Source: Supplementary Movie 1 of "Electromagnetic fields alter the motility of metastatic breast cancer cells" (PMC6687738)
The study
The authors use a microfluidic device with parallel microtracks and a Helmholtz coil to apply weak, non-contact, asymmetrically alternating induced electric fields (iEFs, 100 kHz) to cultured human breast cells, with or without an EGF gradient, and test how migration and its signalling respond.

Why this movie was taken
It compares six conditions in GFP-tagged MDA-MB-231 metastatic breast cancer cells (green). Each panel is one microtrack, 700 µm long; dotted white lines are its walls, 20 µm apart. Cells enter from the seeding port (bottom) towards the media port (top). Left three panels: no EGF; right three: EGF gradient, highest at the top (red wedge). Within each set: no iEF, iEF in the direction of migration (up arrow), iEF against it (down arrow). The red line is a reference level taken from the untreated control. Fluorescence time-lapse, 10x objective, 5 min between images, stated duration 12 h; no clock is printed, and the file's 121 frames would span only 10 h at that interval.

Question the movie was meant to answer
Does an iEF change how cells move along the tracks, and does this depend on its direction or on EGF?

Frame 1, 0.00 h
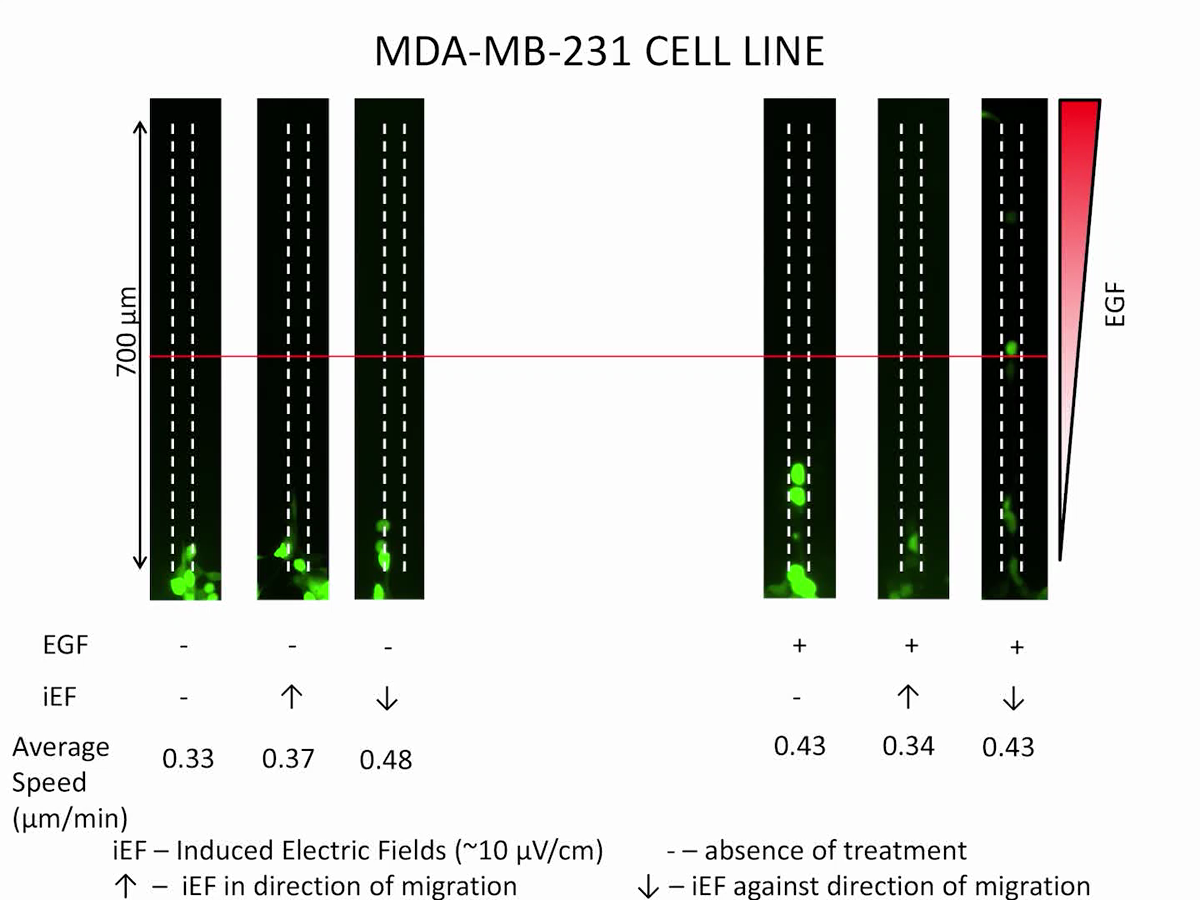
These are MDA-MB-231 cells, a highly motile triple-negative breast cancer line, filled with GFP so that each cell body is visible but its actin and signalling are not. In narrow channels such cells typically become elongated and polarised: Rac- and Arp2/3-driven actin assembly extends the front, while adhesion and myosin contraction bring up the rear. The track reduces this to movement up or down. On the scale of the 700 µm arrow its walls are drawn about 31 µm apart, not the stated 20 µm, so distances read against the arrow could truly be about a third smaller. EGF can bias movement because EGFR, abundant in this line, signals to actin and myosin at the side facing more ligand; EGF-driven migration of these cells needs Rho (PMC3819718). The test is whether an iEF of about 10 µV/cm, far weaker than the fields usually used for galvanotaxis, alters motility, and whether its direction matters with or without EGF.

For now most cells sit at or near the seeding port, many rounded and clustered, probably not yet fully spread or polarised. One cell under the upward field without EGF already sends a thin process into its track. With EGF alone, two rounded cells are already over 100 µm in. With EGF and the opposing field, elongated cells occupy the entrance and one cell is already at the reference line, with a fainter one beyond. Since these head starts precede any filmed response, displacement is a fairer measure than final position.

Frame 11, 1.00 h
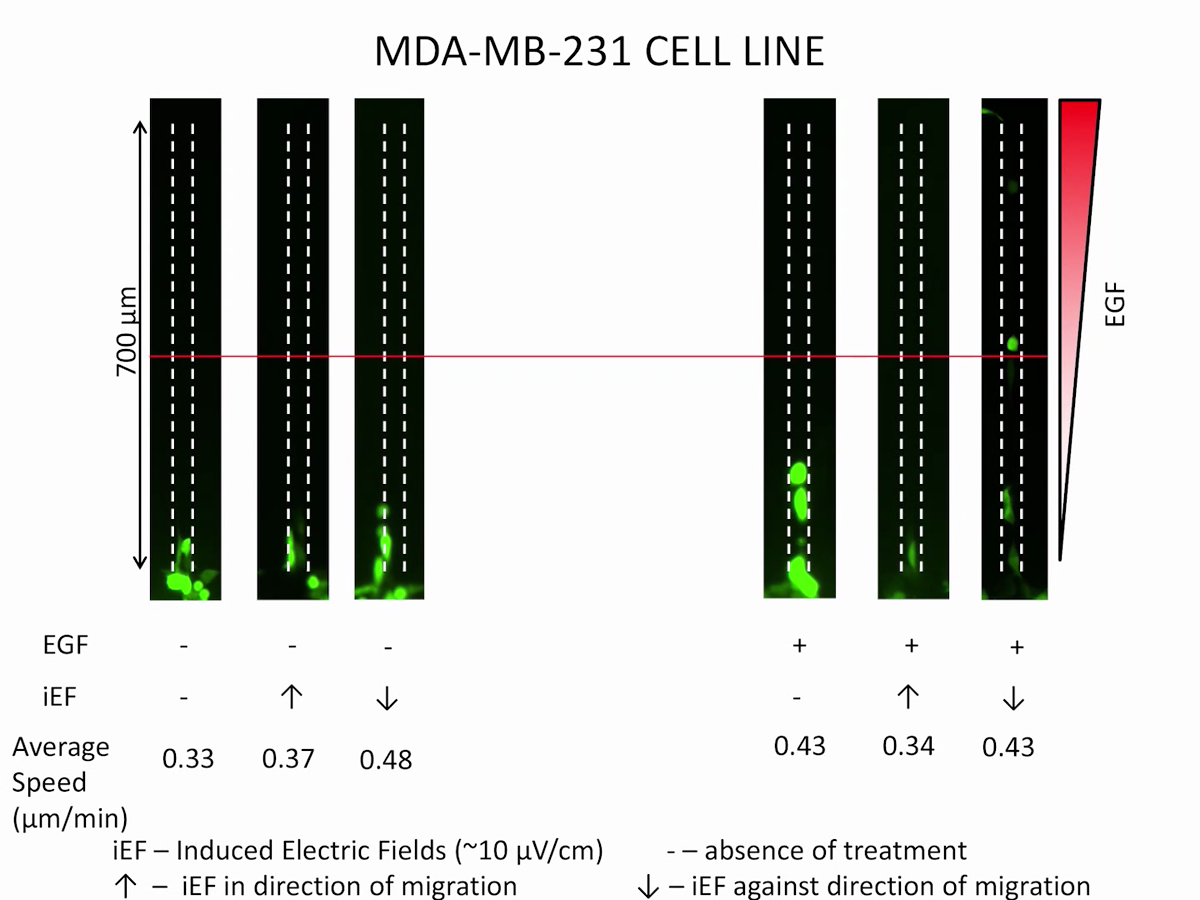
In the first hour these cells mainly spread, polarise and enter the tracks, so entry probably limits progress more than crawling speed does. Without EGF, cells under the opposing field go furthest: they lengthen into a file along one wall, and the leader gains about 20 µm while the cells behind close up. Under the upward field, a cell at the mouth turns and stretches along the wall. The faint process noted earlier now lies beside it, so it may belong to a dimmer cell. Untreated cells barely advance.

EGF does not yet drive uniform ascent. With EGF alone, the upper cell stays put while the lower one elongates slightly back toward the port; with the upward field, the entrance cell slips back and thins. Under the opposing field, the faint far cell climbs roughly 50 µm, yet the rounder cell at the reference line gains under 10 µm. Such variation, probably reflecting differences in polarity and adhesion, makes one hour too little to assign an iEF effect.

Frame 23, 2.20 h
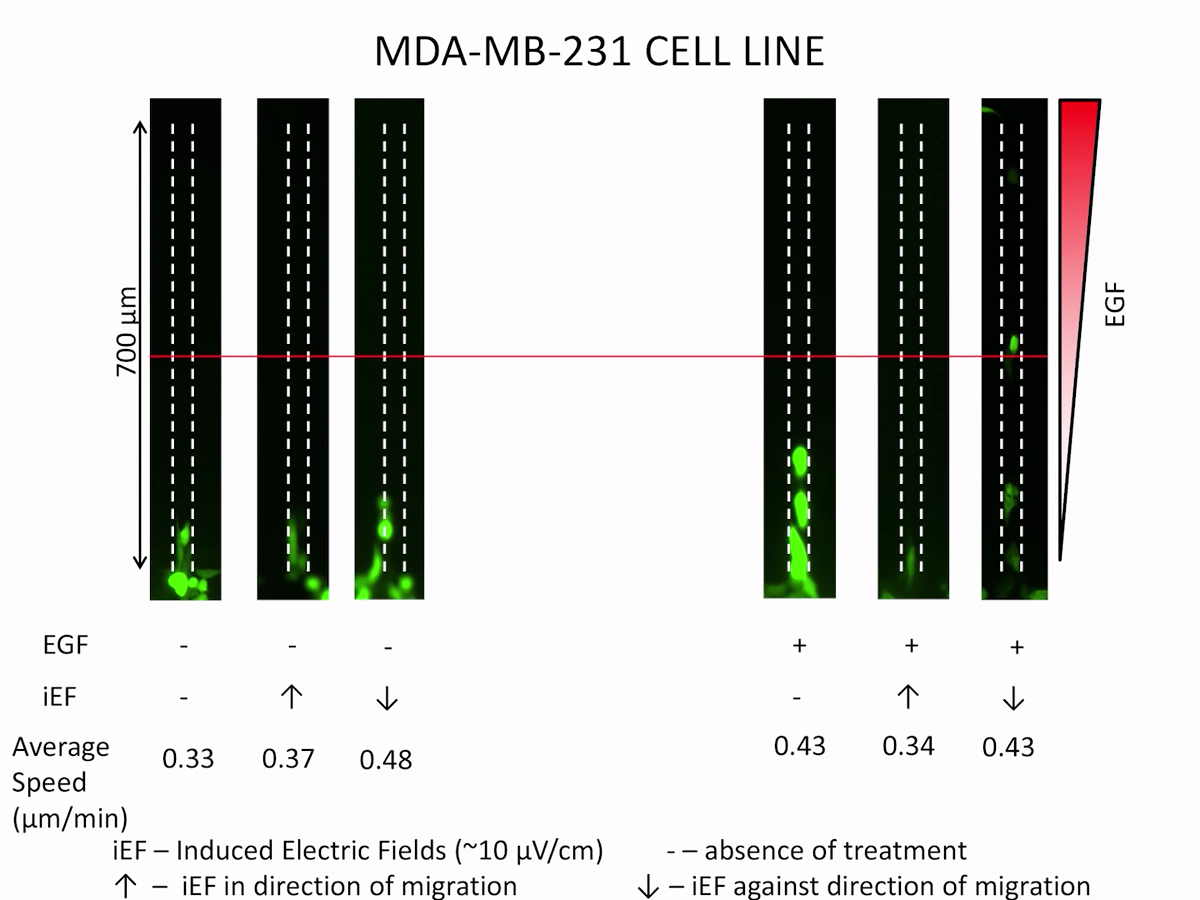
Cells are now pulling out of the crowd at the port, still slowly and unevenly. The clearest entry is with EGF alone, where the rounded mass at the mouth stretches into a wedge across the track and its front climbs about 40 µm. The upper cell, which stayed put earlier, rises steadily by nearly 20 µm, but the one between them lengthens without net ascent. One shared gradient thus yields different responses, probably because the cells differ in polarity or traction.

Without EGF, the untreated lead cell also advances about 20 µm. Under the opposing field, the second cell climbs roughly 25 µm and becomes compact as its trailing end shortens, consistent with myosin-driven rear retraction; the leader gains only about 10 µm and may be blocking it. Under the upward field, the entrance cell lengthens and dims, perhaps by flattening.

With EGF and the upward field, the cell slips back slightly again. Under EGF and the opposing field, the cell at the reference line narrows but stalls, while the far one gains under 20 µm. No consistent iEF effect is separable yet.

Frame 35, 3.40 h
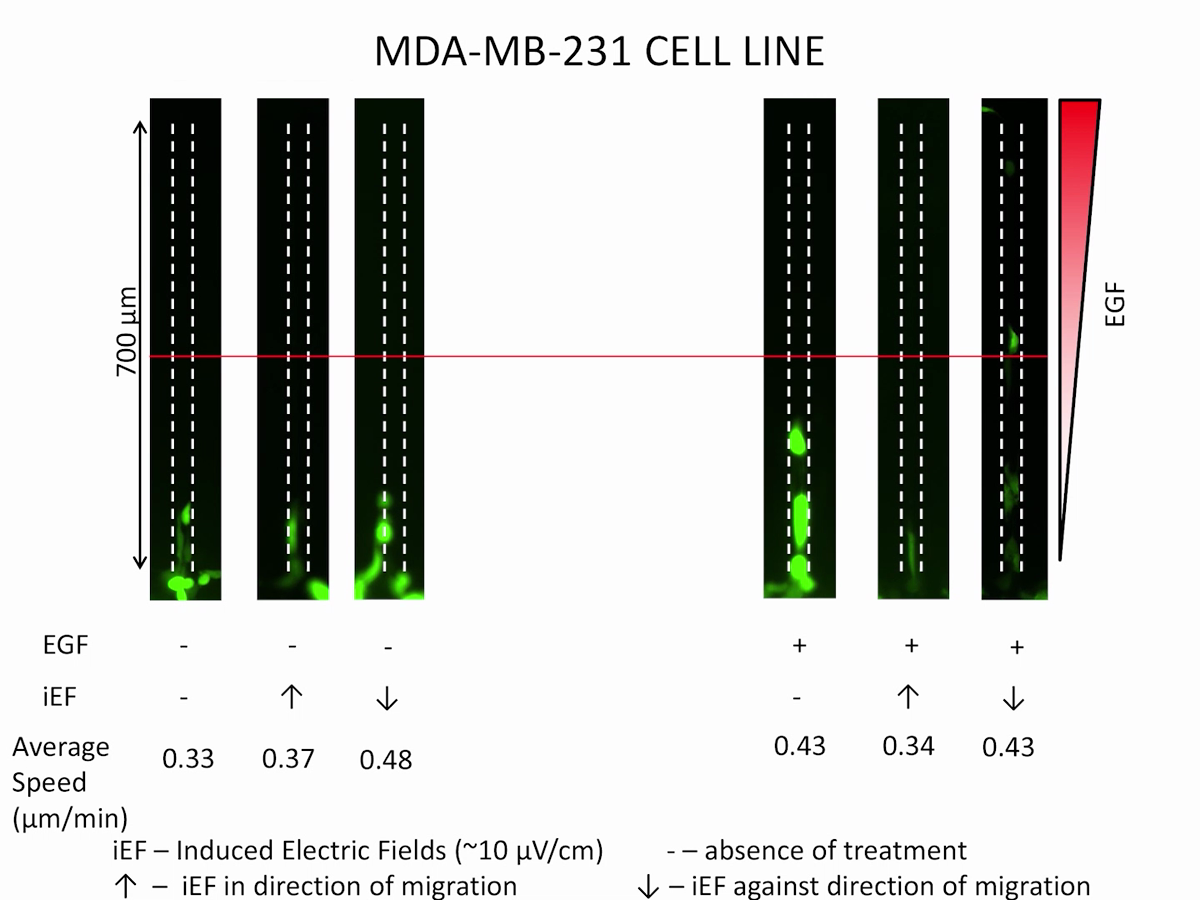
Movement is now limited by individual cells stopping and starting rather than by entry alone. The untreated leader and the upper cell with EGF alone each climb about 30 µm, so EGF gives no visible advantage between these two. The EGF cell develops a tapered front, consistent with protrusion focused up the track. Behind it, the middle cell stalls while the wedge-shaped cell closes against it; the merged column then separates from cells at the mouth. Contact and crowding probably slow these followers, although saturated GFP hides their boundary.

Without EGF, the pair under the opposing field nearly halts, even as a cell behind stretches toward it. Since this track's listed average speed is the highest, its cells evidently move in bursts. Under the upward field, the cell gains only about 10 µm. With EGF and the upward field, the cell reverses its earlier slippage, extending its front about 20–30 µm. Under EGF and the opposing field, the cell at the reference line reshapes but barely advances, and the far cell gains about 10 µm. The fields still show no consistent ranking.

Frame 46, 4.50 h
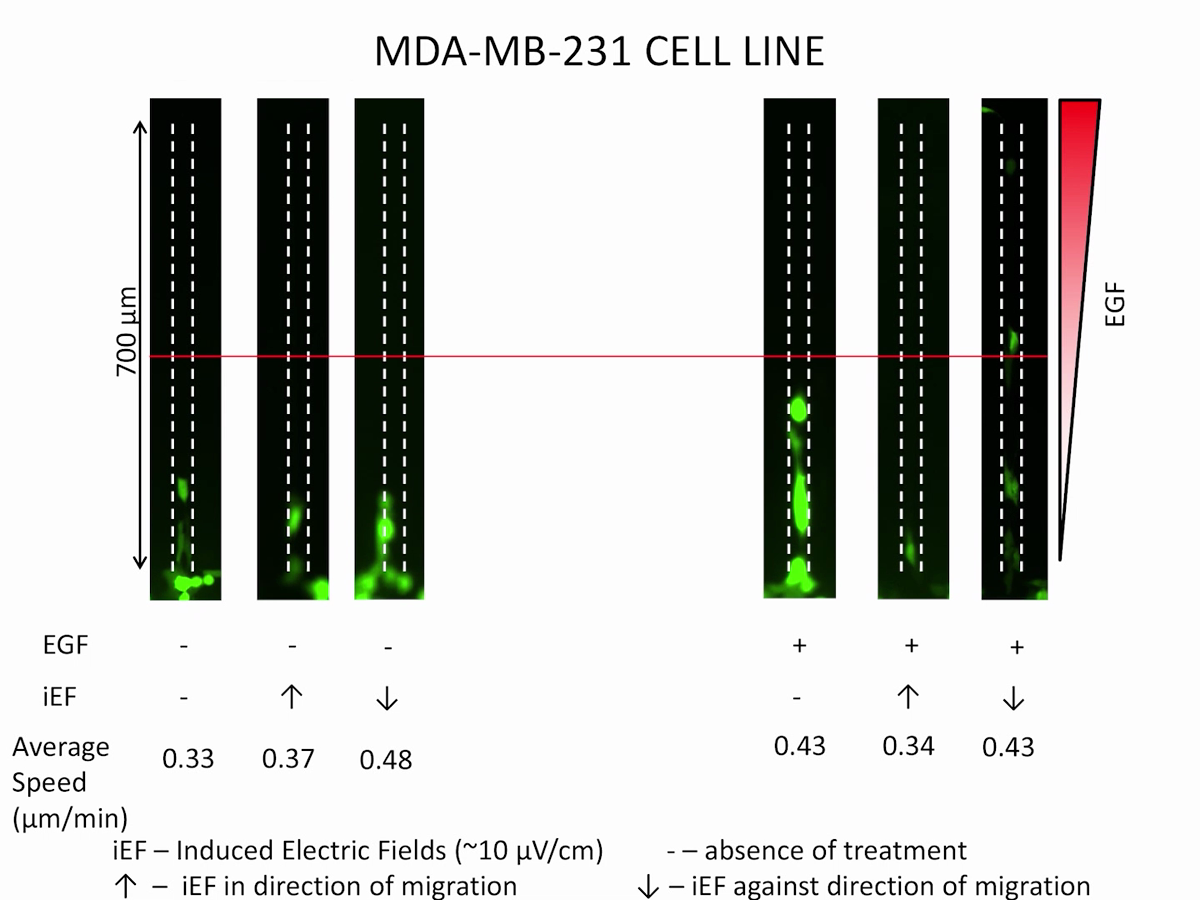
With EGF alone, cells now advance by extending a front first and moving the body later. The merged column sends a thin process about 60 µm toward the upper cell while its rear shortens by roughly 25 µm, consistent with actin-driven protrusion followed by myosin-driven retraction. The process could instead be a dim cell emerging from the column, since saturated GFP hides the boundaries. The upper cell climbs about 50 µm, slowing midway. The untreated leader gains about 40 µm, so EGF's edge remains small and unproven.

Protrusion does not guarantee progress. Under the upward field without EGF, the cell extends, shortens and slips back, then climbs again for a net gain near 15 µm. With EGF and the upward field, it draws its thin front back into a compact body, undoing its earlier extension, probably because the front adhered poorly. Cells under the opposing field nearly stall with or without EGF, so neither field direction speeds these cells consistently.

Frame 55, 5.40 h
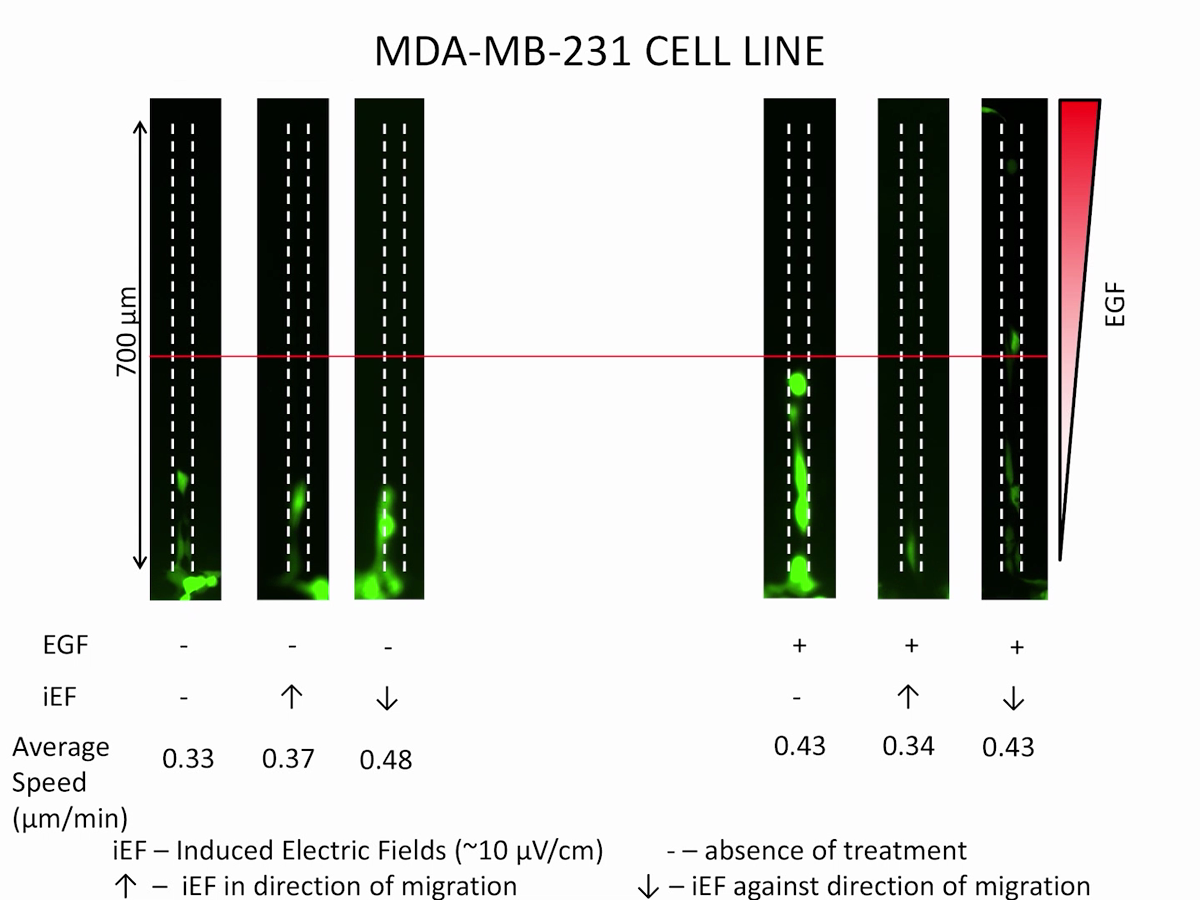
The EGF-alone cells now move more persistently than the others, while most of the rest stretch or pause. The upper cell climbs steadily by about 40 µm, whereas the untreated leader slows to roughly 10–15 µm. This widens EGF's apparent edge, but it compares only two cells. Below the upper cell, the faint tip keeps pace and its link to the column lengthens, so it could still be a long protrusion or a dim cell trailing a tail. A waist now divides the column into a tapered front cell and a rounder follower whose rear barely moves, supporting the earlier view that two cells had merged.

Under the upward field without EGF, the cell lengthens and advances about 30 µm, trailing a thin tail, probably because its rear adhesions release slowly. With EGF and the opposing field, a lower cell sends a thin process about 30–40 µm upward without its body following, and the cell at the reference line stays put. Cells in the other two field-treated tracks barely progress, so field direction still predicts little.

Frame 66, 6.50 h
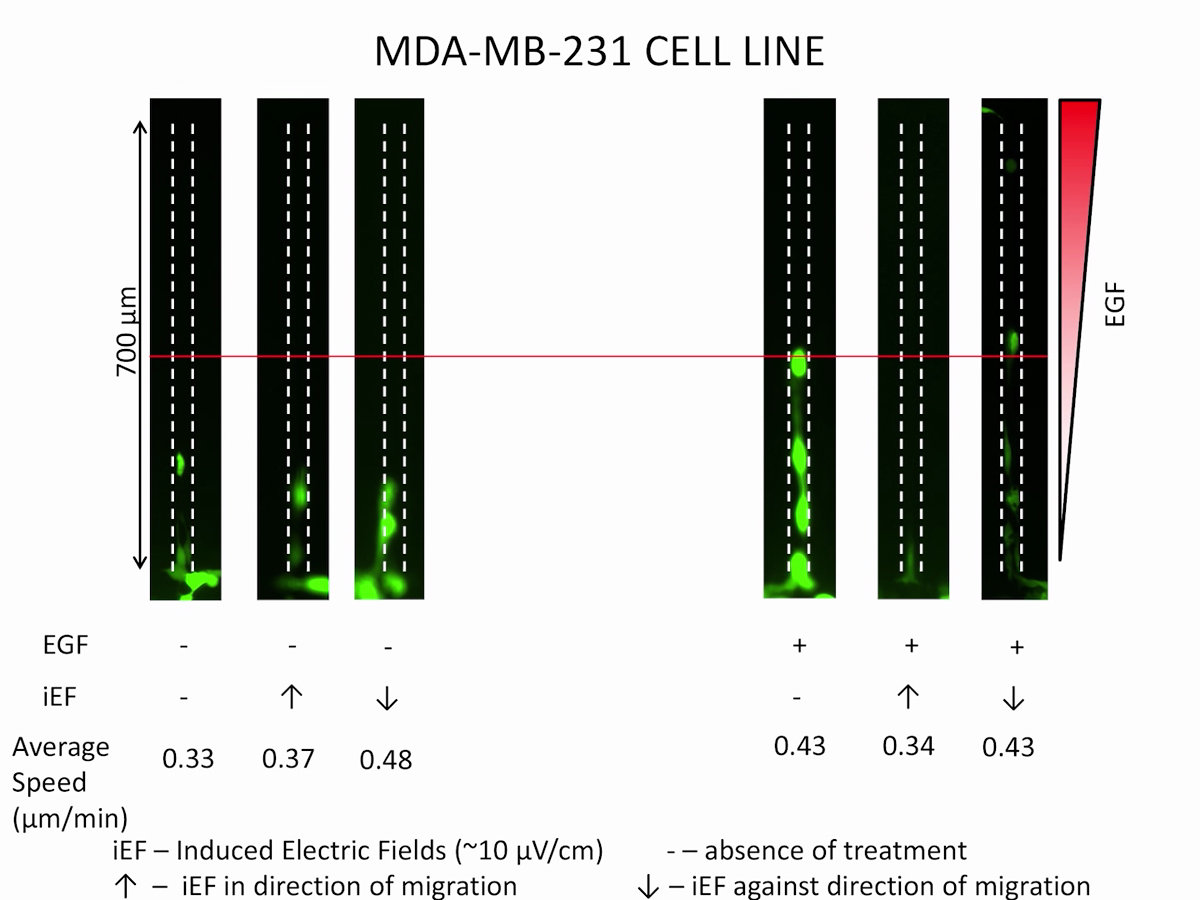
The EGF-alone cells now show the full crawling cycle, with bodies catching up to fronts extended earlier. The upper cell climbs about 30–35 µm and its front reaches the reference line. Below it, the front cell of the column gathers into a compact spindle roughly 25 µm higher, while the follower stays put and only a thin strand joins them. This confirms two cell bodies and fits myosin contraction pulling up the rear. The faint tip above them loses its bulge and becomes a dim strand, which favours a protrusion but does not exclude a thinned cell. The untreated leader resumes, gaining about 25 µm, so EGF's edge narrows again.

Under the upward field without EGF, the cell rounds up and loses its tail with little front advance; a faint body left behind may be another cell. With EGF and the upward field, the cell thins and dims without climbing. Both opposing-field leaders stall. With EGF, the process noted earlier now looks separate from the body below, so it may be a dim cell.

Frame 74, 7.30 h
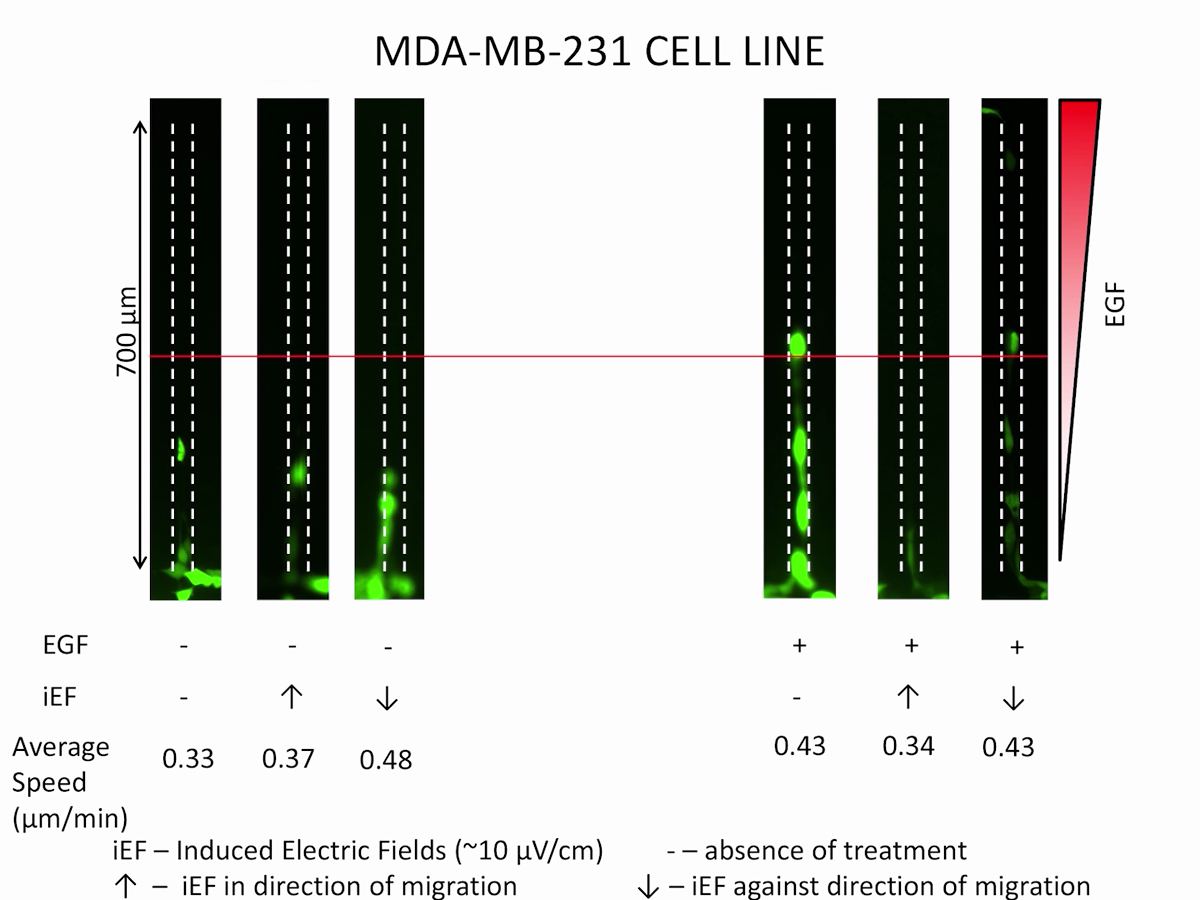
Cells under the opposing field without EGF leave their long stall, again showing that movement comes in bursts. The second cell hardly moves at first, then climbs about 30 µm, mostly late, trailing a long process toward the port that is probably its slowly releasing rear or a cell behind. The dimmer leader gains only about 20 µm, so the gap narrows and the leader may still limit the follower. Under the upward field, the cell that rounded up also climbs about 30 µm, suggesting that losing its tail freed it to advance. The untreated leader gains about 20 µm.

With EGF alone, the upper cell crosses the reference line after rising nearly 30 µm, while its followers gain about 15 and 5 µm, so the strand between them stays stretched. With EGF and the opposing field, the dim spindle climbs about 30 µm while its lower neighbour stays put, strengthening the separate-cell reading; the cell at the reference line remains stalled. Under EGF and the upward field, the thin cell re-extends about 25 µm. Fields in both directions thus permit advance, without a clear directional effect.

